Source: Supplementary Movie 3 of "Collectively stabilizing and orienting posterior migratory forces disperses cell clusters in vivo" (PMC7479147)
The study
The authors use two-photon live imaging of Drosophila embryos to ask how primordial germ cells (PGCs), which sit as a tight cluster in a pocket of endoderm during gastrulation, come apart into individual cells, and what actomyosin and the receptor Tre1 do in this.

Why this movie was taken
It is part of the basic description of wild-type PGCs, giving a closer view of single cells at the time of cluster dispersal. PGCs express lifeact-tdTomato from the nanos promoter, which reports F-actin; it is shown in pseudocolour (dark red low, yellow to white high). Each panel is a single Z plane. Two panels side by side, labelled "Tail detached" (left) and "Tail retained" (right), show two examples, both wild type. A cyan outline, added by the authors, marks the followed cell material. The printed clock runs from 0 to 24 min over 13 frames, so about 2 min apart. No scale bar is visible; the surrounding endoderm is not labelled by a marker of its own.

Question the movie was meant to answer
How do the shape and F-actin signal of an outlined PGC, including its tail, change over time, and how do the two examples compare?

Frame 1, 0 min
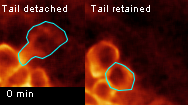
Primordial germ cells are leaving the cluster in which the gut primordium carried them inward, and the two followed cells are at different stages of exit. To leave, a germ cell must loosen its contacts with its sisters and squeeze through the surrounding endoderm, which is unlabelled here and so appears as the dim space around them. Earlier work indicates that the receptor Tre1 polarises these cells, gathering Rho1 and E-cadherin at the rear, where the last contacts with the cluster remain. Actomyosin contraction there could pull the tail in or help sever it; lifeact reports F-actin only, so contraction must be inferred from shape.

The left cell is already polarised: its broad body lies outside the cluster, while a tapering tail still reaches the junction between its sisters. F-actin is enriched toward the tail tip and weak around the body, though in one plane some of the tip signal may belong to neighbouring cortices. The right cell is still compact, pressed against its sisters, with a modest F-actin rim, brighter on parts of its outward side, and no tail in this plane. The question now is whether each cell breaks its rear attachment and keeps, or loses, its tail.

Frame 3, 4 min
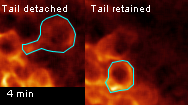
The left germ cell keeps moving outward while its rear stays close to the cluster, so the broad tail is drawn into a slender stalk with a distinct neck. The body and tail are still continuous. The tail's F-actin dims at each step as the tip moves away from the sister junction, which supports the earlier caution that some of the first signal came from neighbouring cortices; actin turnover or a shift out of the plane could also contribute. The narrowing may reflect pulling by the advancing body, contraction of the neck, or both.

The right cell has now acquired a rear. F-actin first builds along its cluster-facing edge by 2 min, then concentrates at one corner as a small nub forms there, while the body rounds up and hardly moves. This is probably the start of a tail, with Rho1-driven actin assembly at the last contact a plausible cause, though an abutting sister's cortex may add to the signal.

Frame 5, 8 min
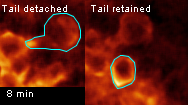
Both germ cells are concentrating F-actin at the rear, which fits a contractile pole forming where each still meets the cluster. In the left cell, the tail's dimming has reversed: signal rises modestly by 6 min, then gathers into a bright tip by 8 min. That tip meets a sister cell's edge, so part of the signal could be the sister's, but the cell is probably still tethered. Its body edges outward, with a faint F-actin arc on the leading side, while the tail stays continuous and widens toward the body. The distinct neck at 4 min was therefore not yet a progressive constriction.

The right cell's nub is gone by 6 min, so it was not a lasting tail. The F-actin there instead spreads into a crescent along the rear, and by 8 min the cell has lengthened into a teardrop with the brightest signal at its point. The rear is tapering as a whole, perhaps through Rho1-driven contraction, though myosin is not visible here. Nearby, an unmarked sister also moves outward, trailing a tapered rear at 6 min.

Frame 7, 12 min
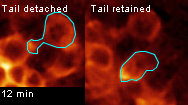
The left germ cell is now separating its tail from its body into two compartments. The broad tail thins to a slender stalk by 10 min. By 12 min its end has rounded into a small bulb joined to the body by a short neck. The body edges back toward the bulb while the neck persists, so stretching by an advancing body cannot be the whole explanation; local constriction is likely, with relaxing tension a possible contributor to the rounding. F-actin stays enriched in the bulb, though dimmer than at 8 min, and shows no obvious ring at the neck. The two parts still look continuous, so no cut has occurred.

The right cell instead moves as a whole. It rounds somewhat by 10 min, then elongates sharply, its F-actin-poor front advancing much farther than its rear. Rear F-actin narrows to one corner, which advances with the cell. Contraction there probably pushes cytoplasm forward into a weak front cortex, and the one-sided indentation could mark squeezing past endoderm.

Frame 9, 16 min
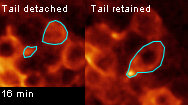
The left germ cell has probably severed its tail: by 14 min its body and tail bulb are separate profiles, and the gap persists at 16 min with no distinct thread across it. The body rounds first, then shows a blunt corner facing the fragment's point, perhaps scars of the broken neck or the ends of a link outside the plane. Neither piece recoils: the fragment keeps its size from 14 to 16 min, and the two stay about as far apart as body and bulb were at 12 min. A local cut therefore fits better than a tether snapping under strong pull. Because the body also shrinks and loses its dark, probably nuclear centre, the plane may be moving off the cell. The fragment keeps more F-actin than the body.

The right cell stays whole. By 14 min its indentation is gone and its front has drawn back slightly and regained an F-actin rim, as a bleb-like bulge would when its cortex rebuilds. The front then advances and broadens while rear F-actin condenses into a bright knob, set off by a one-sided notch. This tail is still continuous and its tip moves forward with the body, so strong rear F-actin accumulation need not mean severing. The sister that left earlier also trails a bright F-actin spot, joined to it by a faint stalk at 14 min.

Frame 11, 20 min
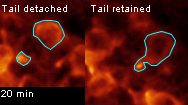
The left germ cell and its tail now behave as independent pieces, which strengthens the case for severing. At 18 min the fragment is drawn into two points, one aimed at the body, whose own corner points back across a narrow gap. By 20 min the fragment is compact, these facing points have withdrawn and the gap has roughly tripled, so a last link outside the plane may have released only now. The fragment stays beside the cluster and grows brighter in F-actin, so its actin persists without the body, perhaps supported by adhesion to sister cells. The body's F-actin gathers on one flank, then broadens into a cap facing away from the fragment, so the cortex is probably repolarising. Its profile also widens again, so some of the earlier shrinkage was probably the imaging plane.

The right cell advances in two steps: its front extends while the tail tip barely moves until 18 min, then the tail follows. By 20 min a distinct neck joins the broad body to a bulb, whose F-actin is dimmer than at 16 min but still the cell's brightest. This resembles the left cell before its break, but here the tail travels with the body. Its rear adhesion has probably released, so a neck alone does not commit the tail to being cut. An unoutlined germ cell beside the left body also trails a thin tail with a bright F-actin tip, so this rear build-up is not peculiar to the two followed cells.

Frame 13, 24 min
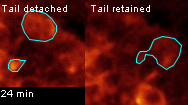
Both germ cells are now free of the cluster and losing the rear polarity they left with, but only one has left its tail behind. The left body rounds up and moves away from its fragment, which stays beside the cluster, so the two separate further with no visible link, the strongest evidence yet for severing. The body's F-actin narrows by 22 min to the flank where it first gathered at 18 min, and the cell then moves toward that flank, leaving only a thin arc on another side. The cap at 20 min was therefore not a settled new rear; it may have marked a future front or a bleb site, but one step cannot show which. The fragment stays bright, tapering away from the cluster, probably held there by adhesion.

The right cell's tail loses F-actin until it nearly matches the body, though focus may contribute. The body swings sideways faster than the tail follows, drawing out a thin, continuous neck. A faint F-actin patch appears near another corner; a bright-tipped process, probably another germ cell's tail, lay against that side at 22 min, so the patch may not be the cell's own. The rear contractile programme is probably switching off as the cell reorients. The tail remains attached when the movie ends; later loss or resorption is unseen.

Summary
Primordial germ cells leave their cluster by polarising, gathering F-actin at the rear and breaking their last contact with sister cells. Earlier work shows that Tre1 orients this polarity outward and that RhoGEF2, an activator of Rho1, is enriched at the rear (PMC9473612); neither is labelled here. The left germ cell already has a tail reaching its sisters at 0 min. The tail stretches and its tip becomes F-actin-rich by 8 min, then rounds into a necked bulb by 12 min. Body and bulb are separate in this plane from 14 min; the gap widens abruptly by 20 min, and the fragment stays beside the cluster while the body rounds and moves away by 24 min. The right cell starts compact, forms a rear F-actin crescent and teardrop shape by 8 min, and moves outward from 12 min with its rear following. By 20 min it has a neck and bulb like the left cell's before its break, yet the tail is still attached at 24 min and has lost most of its F-actin enrichment. Rear contraction probably drives these shapes, but myosin and tension are not shown; in a companion wild-type movie myosin II is concentrated in the cluster's centre, where the rears meet.

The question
Both germ cells become F-actin-rich at a narrowing rear (8–12 min), then differ in what happens to the tail. The left tail necks at 12 min, is separate from 14 min, and remains a bright fragment while the body rounds (20–24 min). The right tail becomes a bright knob at 16 min and a necked bulb at 20 min, but travels with the body and dims by 24 min, still joined. The movie answers the descriptive question clearly for these two cells. It answers only partly whether and when the left tail is truly severed: a single plane could miss a thin thread, and the points facing each other across the gap until 18 min suggest one may have lasted that long. It cannot give frequencies or explain the different fates.

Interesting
First, the severed fragment keeps bright F-actin for about 10 min and even brightens by 20–22 min, while the attached tail dims. Adhesion to sisters may sustain local Rho1 activity, or the body may help dismantle rear actin. I am fairly sure of the difference, though focus could contribute; volumetric imaging with a Rho1 sensor and E-cadherin would test this.

Second, the left body edges back toward its bulb while the neck persists at 12 min, with no obvious F-actin ring there, and neither piece recoils at 14–16 min. Cutting may need local constriction rather than pulling by the body. Confidence is moderate; fast volumetric imaging of myosin, with laser cuts at the neck, would separate the two.

Third, unoutlined germ cells form the same bright rear tips. A neighbour of the left body trails a thin tail ending in an F-actin-rich spot at 16–20 min, and the sister that left early in the right panel trails one at 14 min. Rear F-actin build-up therefore looks common, while the fate of these tails is lost from the plane. Confidence in the tails is fairly high. Membrane-labelled germ cells and endoderm would show how many are shed, and whether endoderm engulfs them, as it does germ cell lobes in C. elegans (PMC9536838).

